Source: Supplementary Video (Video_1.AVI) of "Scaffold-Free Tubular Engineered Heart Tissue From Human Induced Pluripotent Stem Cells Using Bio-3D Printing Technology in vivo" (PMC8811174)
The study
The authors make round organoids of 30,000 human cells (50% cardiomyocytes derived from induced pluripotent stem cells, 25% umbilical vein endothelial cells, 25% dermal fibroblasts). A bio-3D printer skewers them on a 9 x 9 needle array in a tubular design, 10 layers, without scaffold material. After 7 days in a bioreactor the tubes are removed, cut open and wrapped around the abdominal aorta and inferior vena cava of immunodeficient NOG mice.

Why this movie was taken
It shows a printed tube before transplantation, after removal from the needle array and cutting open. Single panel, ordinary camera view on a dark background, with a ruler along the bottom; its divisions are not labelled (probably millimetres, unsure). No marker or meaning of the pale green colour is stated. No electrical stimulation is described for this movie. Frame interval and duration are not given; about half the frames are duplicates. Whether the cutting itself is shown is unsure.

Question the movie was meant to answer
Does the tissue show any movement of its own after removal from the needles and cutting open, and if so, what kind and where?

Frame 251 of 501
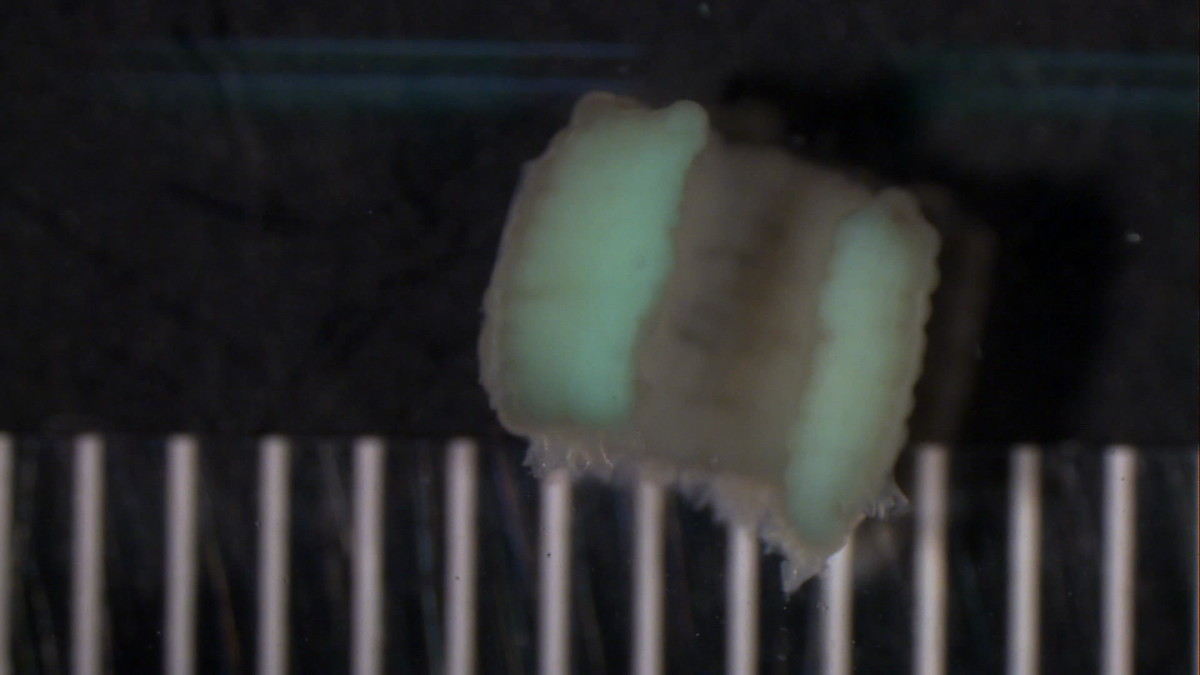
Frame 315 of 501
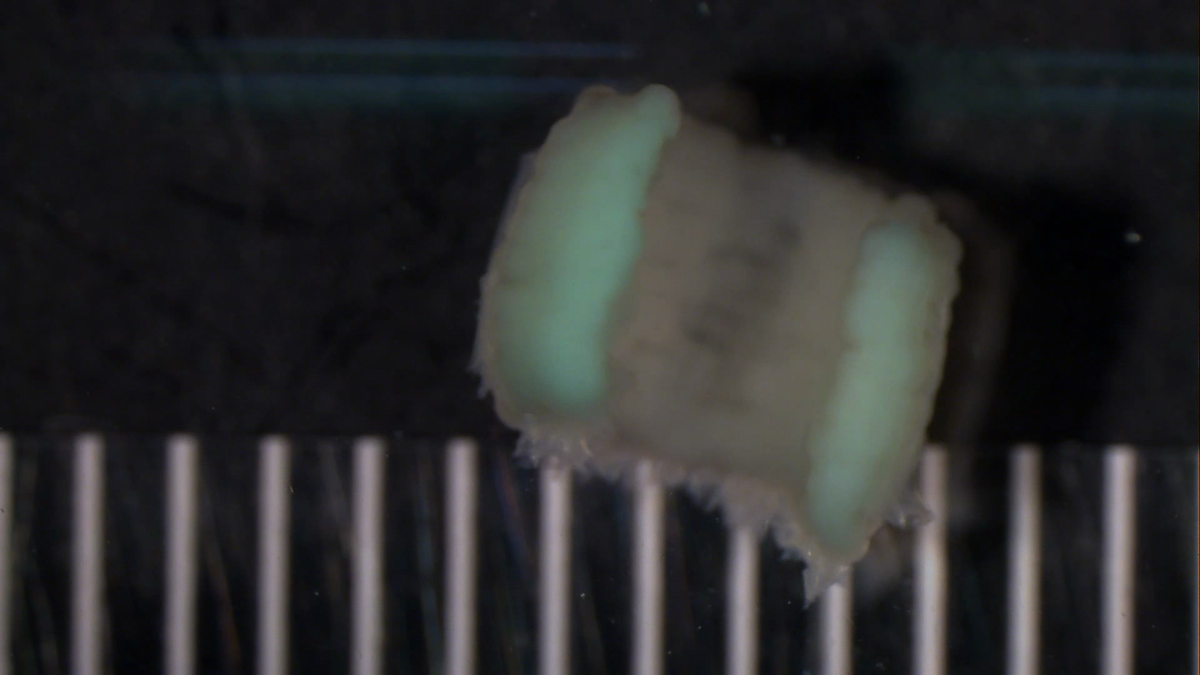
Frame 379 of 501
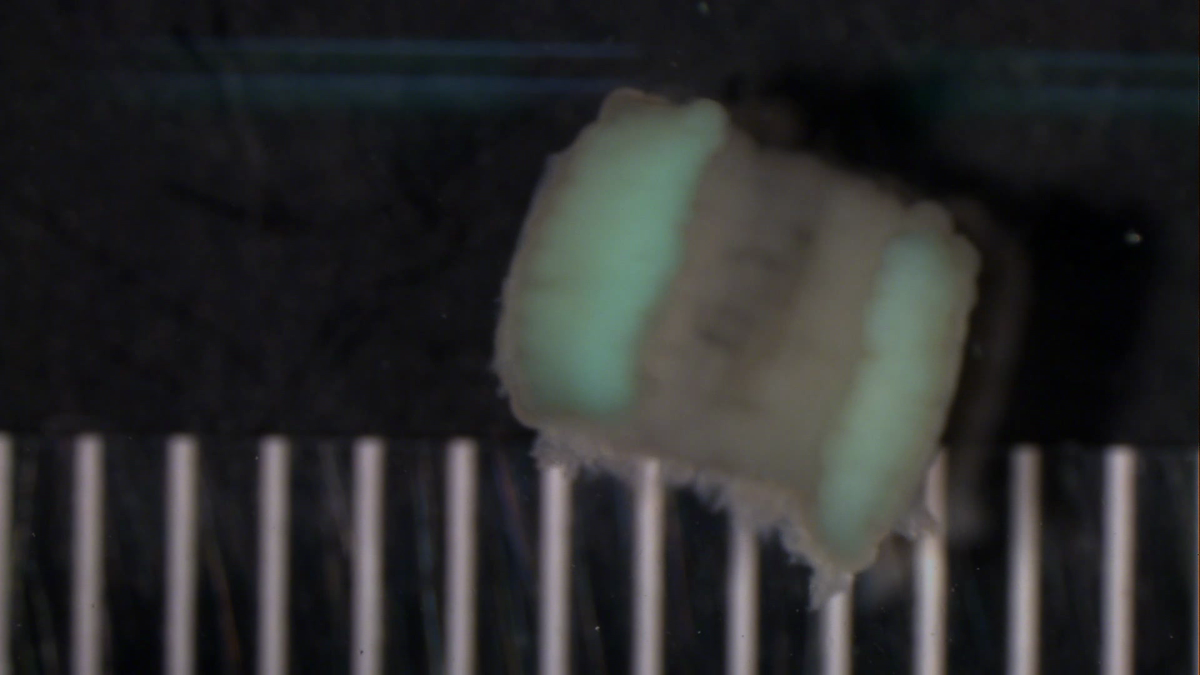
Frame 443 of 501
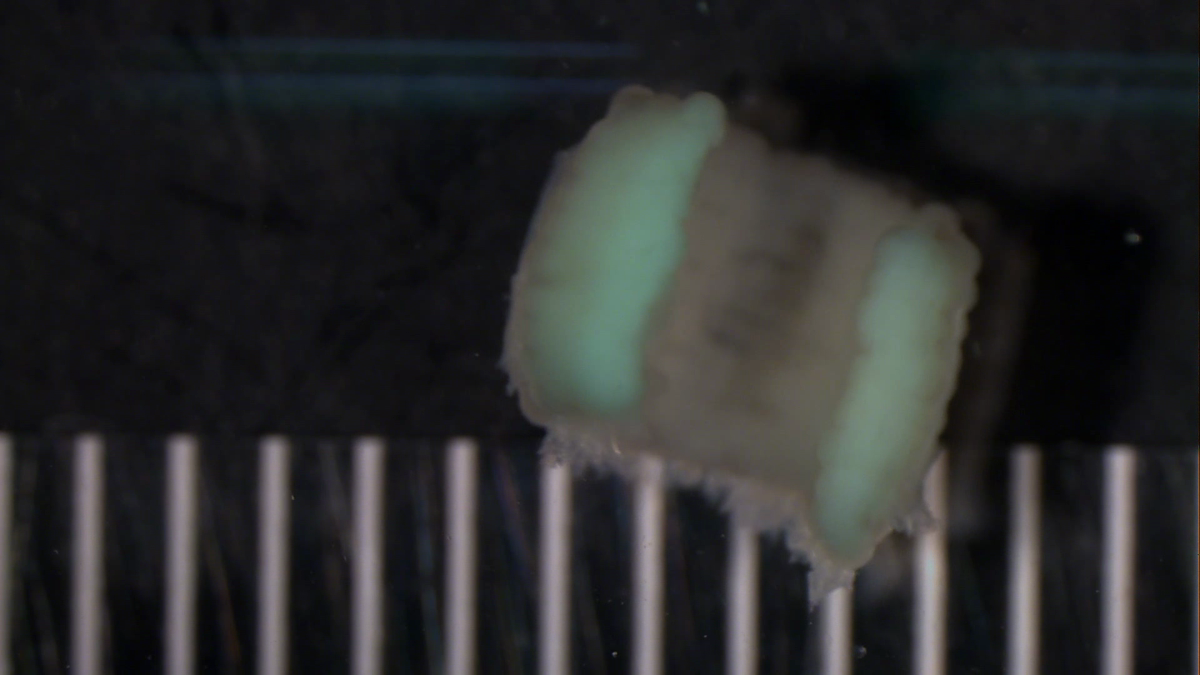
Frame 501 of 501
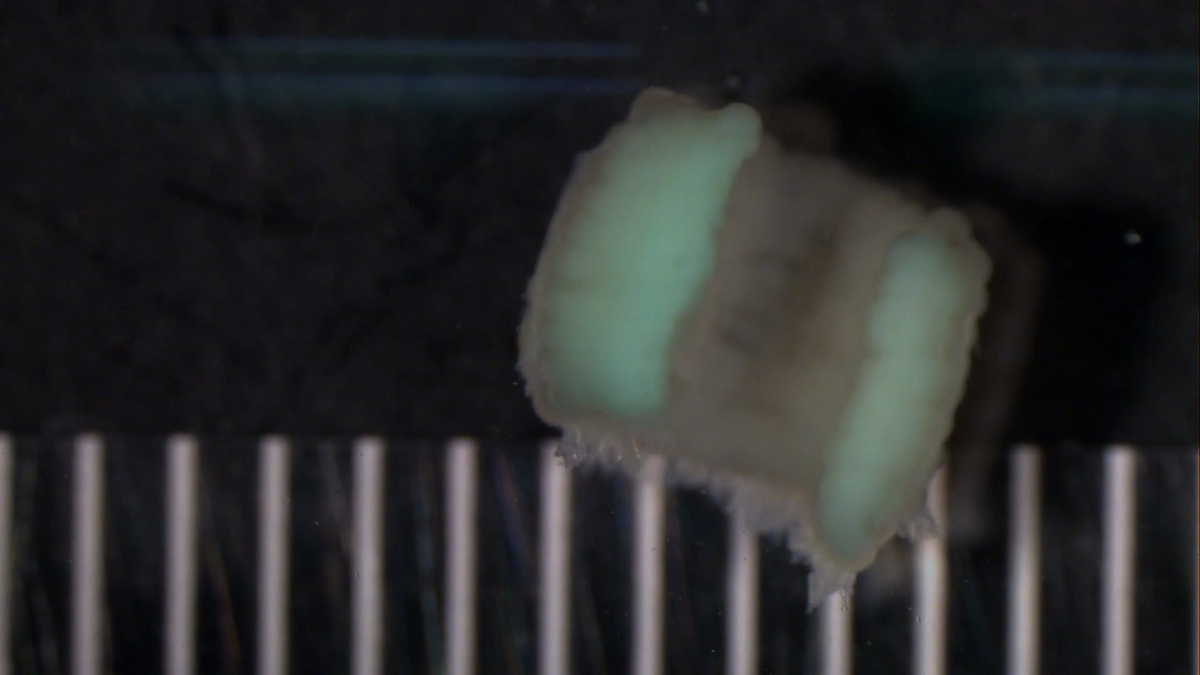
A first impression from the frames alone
The fast stroke narrows the first shape but opens the cut one, with a far larger movement. Seen: in frames 1-249 the quick phase draws the two sides together by about 0.09 ruler division (2%). In frames 251-501 the quick phase (about 7 frames, against about 11 for the return) moves the lips apart, the gap going from about 1.9 to 2.8 divisions, and the whole piece widens by about 0.4 division. Knowledge: cardiac muscle usually pulls faster than it relaxes, so both quick phases are probably contraction. Inference: contractile cells concentrated toward the outer surface would squeeze a closed ring but bend a cut wall outward, like a bilayer strip. A small shortening would then become a large lip swing, and the opened tube would report wall layering without any stain. This also matters for the graft: once cut, its active stroke may tend to unwrap it from a vessel unless it is secured.

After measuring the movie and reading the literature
A cut printed heart tube opens each beat
In one filmed piece of printed human heart tissue, the edges of a slit tube swing apart in the fast part of all 13 beats measured and close more slowly, whereas the fast part of the beat in an earlier, compact view draws the sides slightly together; why this happens was not tested.

What cannot be tested comes first. There is no calcium or pacing mark, no end-on view, no filmed cut and no muscle map of this piece, so the cause of the movement remains inference from one movie.

What is seen is clear. Two shots are joined at frame 250/251. In the first, a compact piece with scalloped sides beats every 16.4 frames. Averaged over 15 beats, its width shrinks 2.2-2.9% in about seven frames and recovers in about nine. In the second, a slit tube beats every 17.9 frames. Its lips part from about 1.75 to 2.53 ruler divisions in seven frames and return in eleven; opening is faster in 13 of 13 beats, and outer width rises 0.35-0.39 division. The lips move in opposite directions while the ruler stays within 0.1 px. The observation stands, with a slightly smaller gap than stated, part of it due to the left lip turning away.

Is opening the contraction? Speed says so, and agrees with the first shot. Lengthwise strain is mixed: the right lip shortens in 7 of 7 fits and the lumen floor in 5 of 7, but the left lip lengthens in 6 of 7, from poor fits, and one right-lip point pair lengthens. The open state is also held slightly longer than the closed one. I put contraction at about 70%.

Why would contraction open a ring? By geometry, equal shortening of both faces would not. A strain difference of about 3% would, similar to the narrowing in the first shot. The first reader's concentration of muscle toward the outside is contradicted in its simple form by the paper: troponin T lines both boundaries, with alpha-actinin and MLC2v on both sides. Two papers on the same printing method do report troponin T at the outer surface or region. An unequal pull of two skins is still possible; so are fibre direction, cut damage and contact with the dish.

'Before and after cutting' is not secure either. The legend describes only a cut-open, beating tube, and the shots may be different views or pieces.

The paper reports spontaneous beating; I found no direction or opening, and its traces are from four-week explants. The nearest paper I opened, PMC6296519, reports beating of such tubes after removal from the needles. What is left as new is the fast outward opening of one slit piece. Unwrapping of a graft is speculation: no vessel is shown. End-on filming with calcium imaging before and after the cut would decide.

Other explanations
1) Opening is relaxation and closing contraction (about 30%): the usual movement of a muscle ring with an even wall. For: longer dwell open, mixed lengthwise strain, no activity mark. Against: contraction would be slower (10.8 frames) than relaxation (7) in 13 of 13 beats, opposite to shot 1 and to usual cardiac timing. If opening is contraction, the cause may be other than stronger outer muscle: 2) fibre direction, damage at the cut edges or a softer lumen side (about 15%): fits two-sided troponin T; not testable here. 3) Lengthwise contraction or stiffening straightening the curled wall against the dish, with gravity and contact (about 15%): little change of lengthwise bow. Separate doubts: 4) Whole-piece roll, drift or camera movement as the sole cause (under 5%): lips move in opposite directions and the ruler is still. 5) Shot 1 may be a different piece, or the cut tube seen from behind; then the cut is not what separates the two movements. Cannot be excluded: the cutting is not filmed and shot 1 hides the far side.

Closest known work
Nearest opened: PMC6296519 (opened, passages): same printer and cell mix; tubes beat before and after removal from the needles (S1 Movie, not seen); troponin T at the outer surface at 21 days; contraction measured as area. New here: fast outward opening of a slit piece. PMC7265390 (opened, passages): contraction of printed tubes measured by needle-tip movement; cardiomyocytes at the outer surface; no slit tube found in the passages. Not opened (abstract starts only): PMC5371992, iPSC cardiac sheets wrapped around rat IVC generate pressure; PMC11001295, closed cardiac rings shortening round a pillar; PMC7385016, passive opening angles of cut left ventricle. Muscle-driven bending of thin films is known to me from memory; searches 29, 34 and 39 returned no such paper, so it is a lead and not a test.

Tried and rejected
First shot 1 height measurement picked up the ruler and was discarded; two 'bottom' patches lay in background and served only as noise controls; replaced in a check. Green-band length of the right lip jumps with the threshold. Left-lip affine fit is poor (6-9 of about 20 points) and gives lengthening in 6 of 7 beats; reported as against the reading, not dropped. Outer-left points slide along the outline. Lengthwise bow: small change, inconclusive. Literature searches on opening angle and thin films gave nothing close.

